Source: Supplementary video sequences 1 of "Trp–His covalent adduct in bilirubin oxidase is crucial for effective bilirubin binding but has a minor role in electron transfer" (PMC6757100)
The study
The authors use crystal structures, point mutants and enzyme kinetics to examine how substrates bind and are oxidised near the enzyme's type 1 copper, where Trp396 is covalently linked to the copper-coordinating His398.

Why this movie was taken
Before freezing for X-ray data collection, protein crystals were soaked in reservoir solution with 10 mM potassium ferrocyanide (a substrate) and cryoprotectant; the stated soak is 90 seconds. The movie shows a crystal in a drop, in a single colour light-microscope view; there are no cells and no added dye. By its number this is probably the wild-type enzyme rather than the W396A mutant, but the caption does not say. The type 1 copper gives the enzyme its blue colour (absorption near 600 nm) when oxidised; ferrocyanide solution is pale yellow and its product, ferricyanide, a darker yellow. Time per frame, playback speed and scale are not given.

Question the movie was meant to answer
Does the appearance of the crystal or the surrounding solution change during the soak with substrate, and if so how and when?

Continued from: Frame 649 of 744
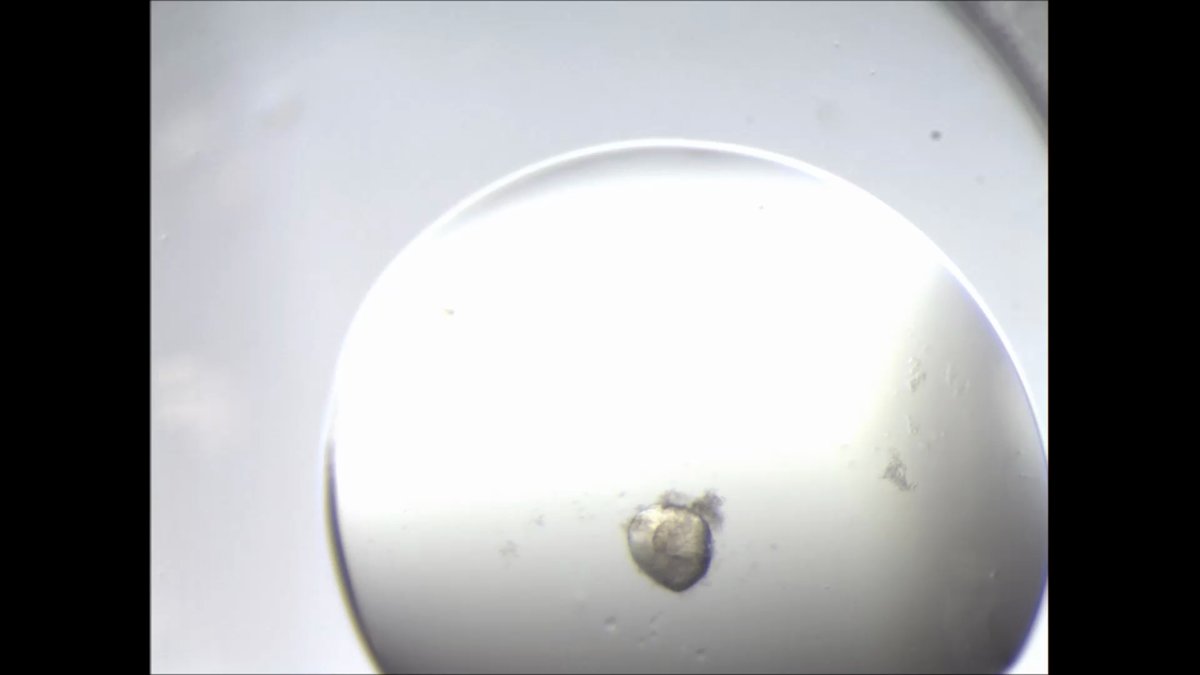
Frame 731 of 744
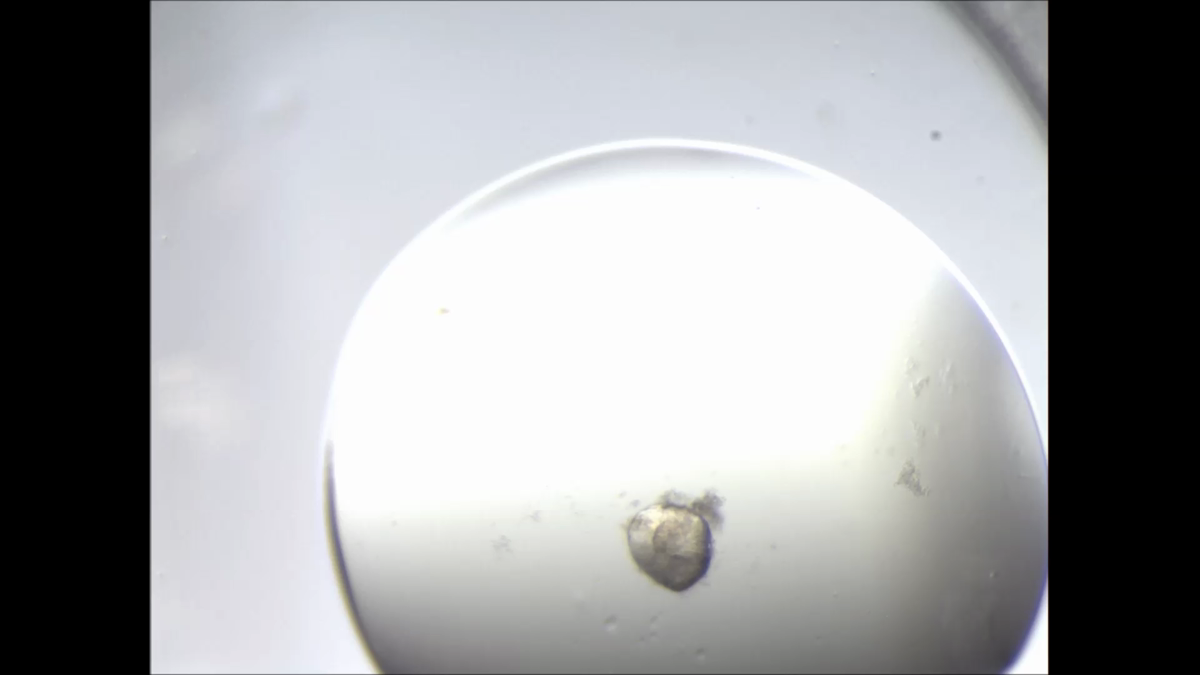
The enzyme ends the movie much as it was: its type 1 copper shows no visible reoxidation, and the crystal keeps its yellow-brown colour, inner outline and sharp edges. Electron supply from ferrocyanide still appears to exceed what O2 removes, in the rim as well as the core.

The liquid has kept yellowing to the end, evenly across the drop, so ferrocyanide is probably still being oxidised while the copper stays reduced. Across the soak, then, both crystal and solution change. The crystal's strong absorption faded toward the middle after the new liquid arrived, then stayed lost; the liquid drifted slowly from neutral to faintly yellow and did not stop when the crystal's colour was spent. That order fits enzyme that fills with electrons first and then turns over at the pace O2 allows, although dissolved enzyme or evaporation could add to the tint.

A crystal frozen now would probably hold mostly reduced type 1 copper, with ferrocyanide or ferricyanide in its channels. Colour cannot show whether either anion sits in the site beside Trp396; that needs the diffraction data. Loose aggregates keep drifting slowly toward the drop's margins, so flow continues around an apparently intact lattice.

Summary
Bilirubin oxidase takes electrons from a substrate at its type 1 copper and passes them to three coppers that reduce O2 to water. In this crystal, ferrocyanide must reach the enzyme through solvent channels, so colour reports the balance between its delivery of electrons and reoxidation by O2.

From frame 1 to 97, the crystal kept the strong blue of oxidised type 1 copper. New liquid, probably the soak solution, arrived by frame 137. By frame 177 the flanks had paled, partly through rotation but partly while the crystal lay still. The blue then shrank to a core by frame 271 and was weak grey-green at frame 367. A trace remained at frame 461 and had gone by about 515 to 555. It did not return by frame 731, so reduction probably outpaced reoxidation throughout. The crystal became yellow-brown, plausibly from ferricyanide with ferrocyanide, and did not visibly crack or dissolve. The movie is a series of stills, each held for about 14 frames; their real spacing is unknown, so these stages cannot be converted to seconds.

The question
Both change. The crystal is blue at frames 1 and 137, yellow-brown with a weakly coloured core at 367, and uniformly yellow-brown at 555 and 731. Most of the loss falls between frames 137 and 461.

The solution changes more slowly and does not stop. Its tint is neutral at frames 1 to 177, so the inflow itself brought no visible yellow. From then on the shaded liquid turns yellower at a nearly steady pace, its blue-to-red ratio falling by about 5% by frame 731, while the field outside the drop stays constant. The tint spreads evenly and goes on growing after the crystal's blue is spent. Ferricyanide from continuing turnover is the best explanation, but delayed escape from the lattice, dissolved enzyme or evaporation could contribute. The movie shows when colours change; it cannot identify the yellow species or prove substrate binding.

In the paper's other soak movie, the crystal also turns from blue to yellowish soon after liquid is added, and its drop also yellows slowly. That ties the bleaching to the added solution, but crystal size and thickness differ and neither movie has a substrate-free control, so their rates cannot be compared.

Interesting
The last oxidised copper sat within an off-centre rounded outline. The outline was visible when that face first appeared (by frame 167) and remained after the colour faded, so it is a fixed feature, and the colour shrank within it. It could mark thicker protein, an inclusion or a less accessible lattice domain. I am confident it is fixed, but unsure what it is. Focal sectioning and diffraction mapping across the crystal would help.

The type 1 copper stays reduced while the liquid keeps yellowing. Oxygen may be depleted inside the working crystal, so that turnover runs at the rate O2 enters and a frozen crystal would hold mostly reduced copper. Alternatively, much of the enzyme may be in the alternative resting form, whose trinuclear site cannot reduce O2 until fully reduced (PMC4510396), with the tint coming from other enzyme. I am moderately sure of the first. Microspectrophotometry near 600 nm during soaks at different O2 levels, then after substrate washout, would test this.

The crystal stays more deeply yellow-brown than the drop. Its lattice may retain ferricyanide or ferrocyanide, or slow turnover may keep replenishing product. Confidence is low, because thickness and scattering also affect colour. Spectra near 420 nm, drops without a crystal, crystals soaked in ferricyanide alone, anaerobic soaks and washout would separate these, while diffraction could locate ordered anions.

